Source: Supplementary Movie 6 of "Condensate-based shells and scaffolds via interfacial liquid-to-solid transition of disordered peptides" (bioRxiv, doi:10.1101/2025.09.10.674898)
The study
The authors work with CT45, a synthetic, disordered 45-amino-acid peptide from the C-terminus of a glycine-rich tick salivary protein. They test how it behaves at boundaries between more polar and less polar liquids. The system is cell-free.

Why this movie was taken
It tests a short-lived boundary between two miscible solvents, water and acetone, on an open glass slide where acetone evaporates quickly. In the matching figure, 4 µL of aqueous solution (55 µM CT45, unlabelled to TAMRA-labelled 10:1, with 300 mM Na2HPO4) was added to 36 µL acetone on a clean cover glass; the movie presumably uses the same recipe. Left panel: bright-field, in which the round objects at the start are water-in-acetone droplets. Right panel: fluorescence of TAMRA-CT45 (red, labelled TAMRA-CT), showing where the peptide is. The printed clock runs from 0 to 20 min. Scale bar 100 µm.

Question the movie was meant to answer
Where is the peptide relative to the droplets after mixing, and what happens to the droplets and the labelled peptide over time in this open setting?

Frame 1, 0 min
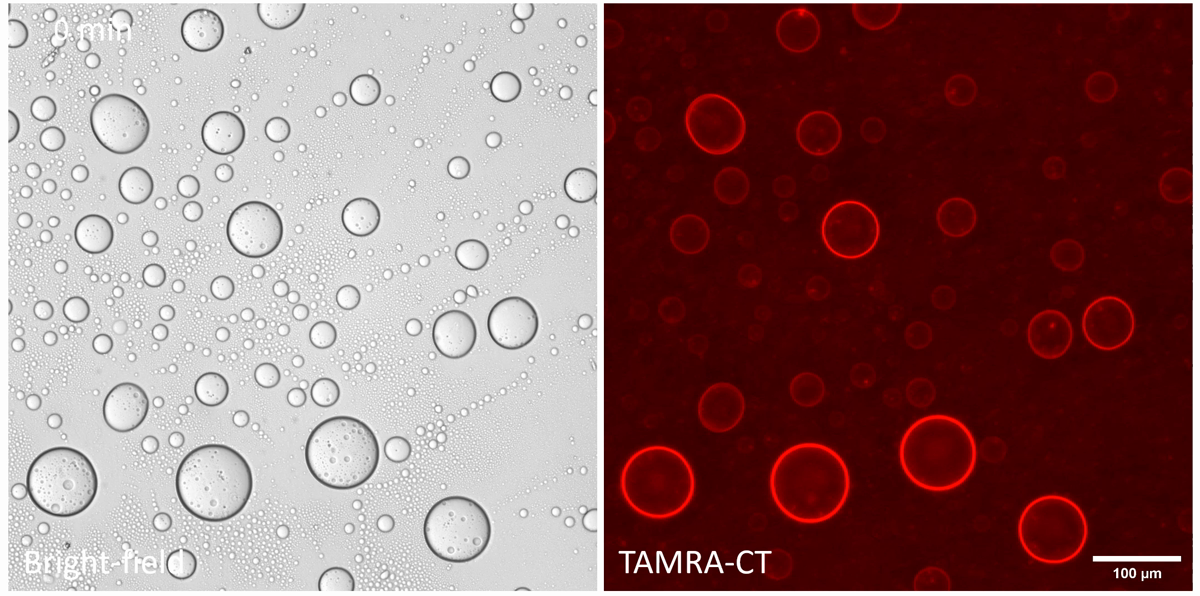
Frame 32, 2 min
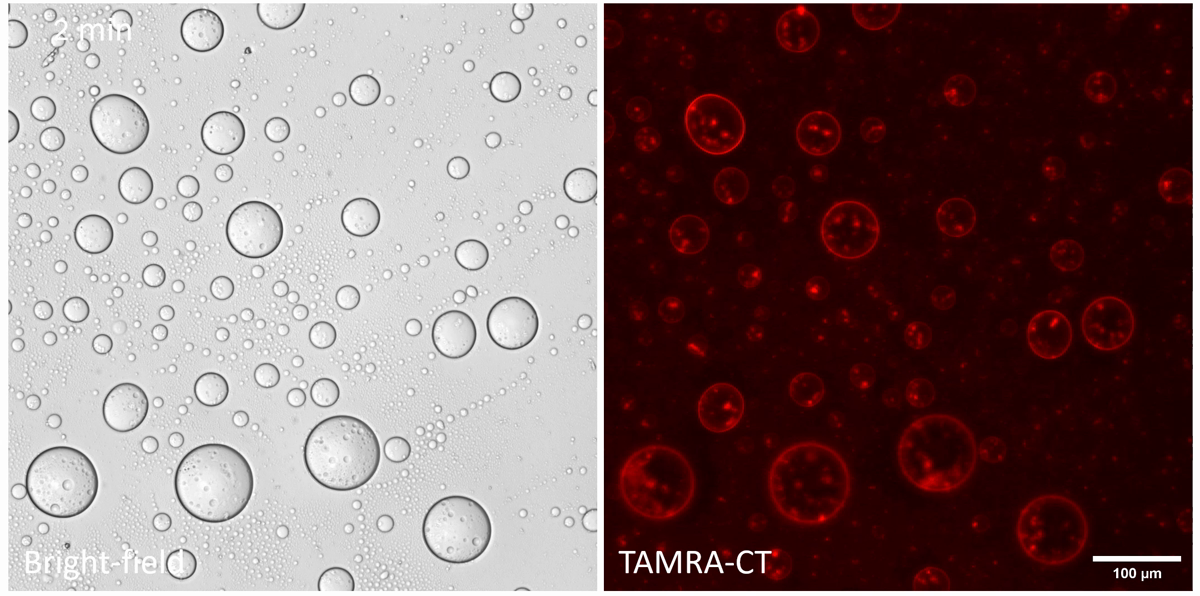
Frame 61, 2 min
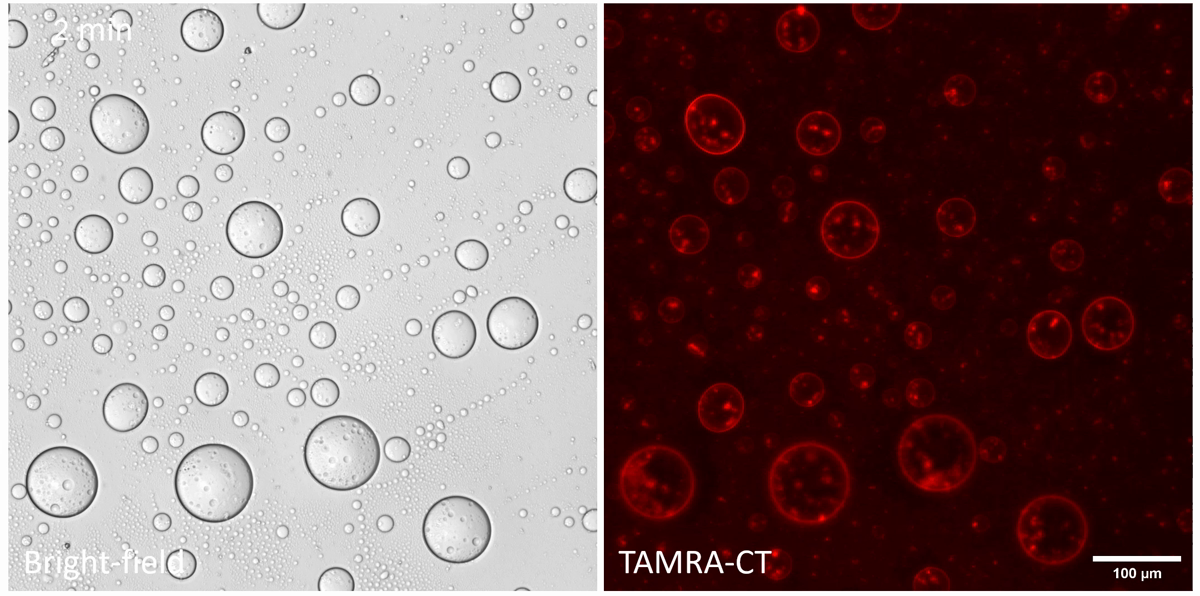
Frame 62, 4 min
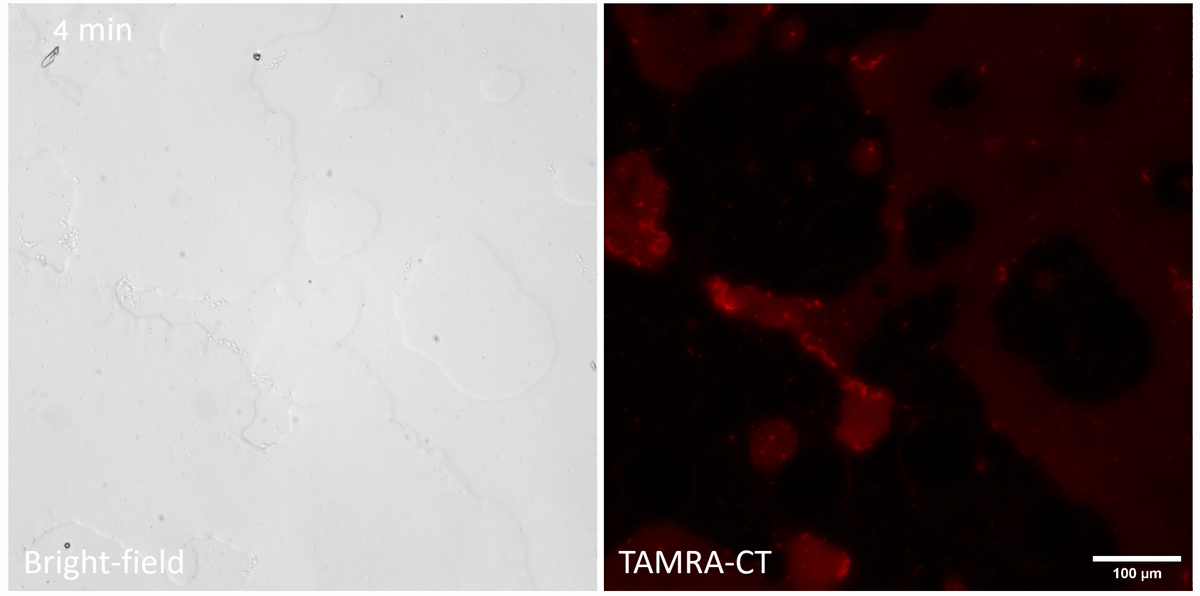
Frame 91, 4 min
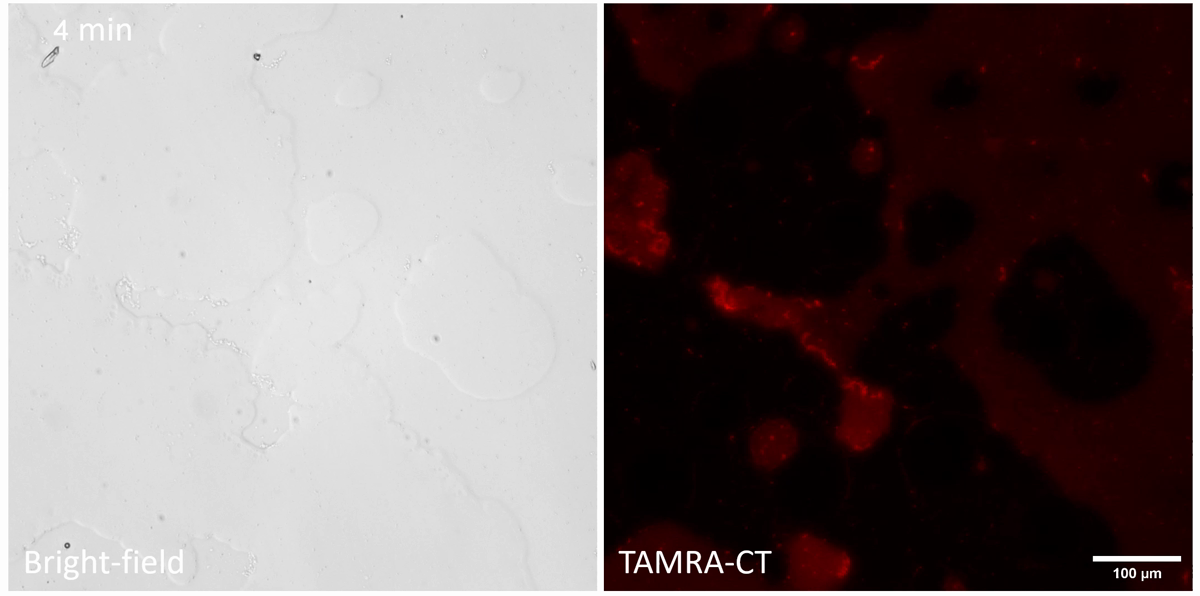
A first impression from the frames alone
The coat thins on the biggest droplets first, while clusters appear within their outlines. Seen: between 0 and 2 min the brightest rims, on the largest droplets, lose more than half their signal above background. Mid-sized rims hardly change, and bright spots appear in droplets of nearly every size. The large droplets barely change diameter, so dilution by growth does not explain the loss. Inference: the coat may itself condense once it exceeds a threshold density, gathering from a uniform layer into dense patches and leaving every droplet with a similar lower coverage. The alternatives are a focus change that affects tall droplets most, or desorption followed by nucleation inside.

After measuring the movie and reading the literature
Biggest droplets lose peptide coat as clumps appear
In one field seen at only two moments two minutes apart, all four of the largest water droplets lost more than half of their bright peptide rim while droplets about half as wide kept theirs, and peptide clumps appeared in most droplets; early shell break-up is the likeliest cause but was not tested directly.

Three tests this finding needs could not be run: images between 0 and 2 min, z-stacks, and calibrated intensity. The movie offers two held stills of one field, so which coat thinned first is unknown.

CT45, a disordered tick peptide, coats water droplets in acetone. Between the two stills, all 4 of the largest droplets (72-84 µm) lost 57-65% of rim signal, a minimum because their first image is clipped. So did 2 of 3 of the next size, by about 40%. None of 24 smaller droplets lost more than a quarter. Whole-droplet signal fell in 4 of 4 largest under every mask tried, and rose in all 16 small droplets of 11-17 px radius class (R 10-17). Clumps increased in 25 of 28 droplets above 10 px radius.

Size is a weaker guide than the title suggests. In the 8 droplets between 17 and 30 px radius, loss does not follow size (rho 0.05) but follows slight swelling (rho -0.95). An elliptical 64 µm droplet kept its rim. Similar final rim brightness also depends on the four largest.

The reader proposed that the coat condenses above a threshold density. Patchy caps in 4 of 4 largest droplets fit a coat that regroups. The threshold does not fit: 5 of 5 mid-sized droplets gained clumps without comparable rim loss, and signal lost from large rims is not recovered inside. The bath dims by half, so clumps may draw on it. Clump positions fit a shell but do not exclude the interior.

I favour early shell break-up at about 45%; the cause is inferred. The authors report breakage within minutes and possible incomplete setting. Supplementary Figure 8, one separate run, shows by eye dimmer large rims and spotted small droplets at 50 s, then debris. Focus is a serious rival at about 20%, because the largest rims broaden; unchanged bright-field edges and lower totals argue against it as the whole cause. Neither other movie opened repeats the finding. Sealed-well figures show slow network formation instead.

The nearest paper I opened shows the parent peptide condensing on evaporation and at a phosphate interface, without droplet coats. What remains new is narrow: in one field, coat loss before full breakage was confined to the largest and most swelling droplets. Fixed-exposure confocal stacks every few seconds would separate break-up, focus and desorption.

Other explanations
1) Focus change affecting tall droplets, about 20%. For: outer flank of the four largest rims widens from 2.0-2.5 to 2.75-3.5 px, not in small droplets; one of three fixed marks softens 22->17, the others 19->17 and 16->16; apparent swelling could be partly optical. Against: bright-field rims of the same droplets stay as deep and narrow; whole-droplet signal falls under all 18 mask choices.
2) Threshold condensation of the coat (first reader), about 12%. For: patchy caps in 4 of 4 largest; equal rims among R>17. Against: equal rims depend on the four largest (exponent 1.53 without them); in R 17-24, 5 of 5 gain spots while 0 of 5 lose >25% of rim; R 10-17, 13 of 16 gain spots with thinner starting coats; in the four largest, ring loss of 79-111k units is not matched by core change of -49k to +15k. Dye self-quenching or gain change could hide a balance; neither was testable.
3) Desorption with clumping in the lumen, or supply from the bath, about 18%. For: bath about 61->31 while smaller droplets gain; Supplementary Figure 8 at 0 s shows a bright bath and dark droplets. Volume location not excluded (p=0.18).
4) Display rescaling or bleaching alone, <5%: a single gain cannot lower 4 of 4 largest and raise 16 of 16 small.
5) Clumps merely on bright-field inclusions: match in 2 of 12 large droplets; not general.

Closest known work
Nearest: PMC11794139 (opened, passages), the parent tick GRP77 and its C-terminus condense on evaporation and at a protein-phosphate interface. Same: peptide family, salt and evaporation triggers, interface. Differs: no coat on solvent droplets, no rim loss. 
PMC13648271 (opened, passages): evaporation with salt turns interfacial Pluronic into clusters or a lattice; different molecule, contact line. 
PMC10396963 (opened, passages): disordered FUS LC sets into a solid film at air/water; planar, no break-up. 
PMC10683496 (opened, passages): surface-to-volume ratio sets surfactant coverage in microdroplets; fits brighter large rims at 0 min; no clustering. 
PMC6418704 (opened, passages): droplet size shifts phase-separation onset in coated droplets; heating, other polymer. 
Left as new: only that, within one field, coat loss was confined to the largest and most swelling droplets, ahead of complete breakage.

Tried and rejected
Came out against my first reading: size trend absent in R 17-30 (rho 0.05); rim convergence not kept there (exponent 1.53); spot positions do not separate shell from volume; largest rims broaden; one elliptical large droplet kept its rim; no coat-to-clump balance; 0 of 2 other movies repeat it. Swelling link weaker in R 10-30 (partial -0.50, n=24). 
Checked: drift 0.2-0.6 px; clipping; repeated stills; masks and backgrounds; bright-field inclusions, 2 of 12. Noise as a gain test unusable after compression. Movie 7 local contrast flat for over an hour, individual rims not tracked. Movie 3 viewed only. Supplementary Figure 8 pixels unavailable to scripts. Could not be run: z-stack, time points between 0 and 2 min, absolute intensity, self-quenching control. Eight literature searches gave no direct match.

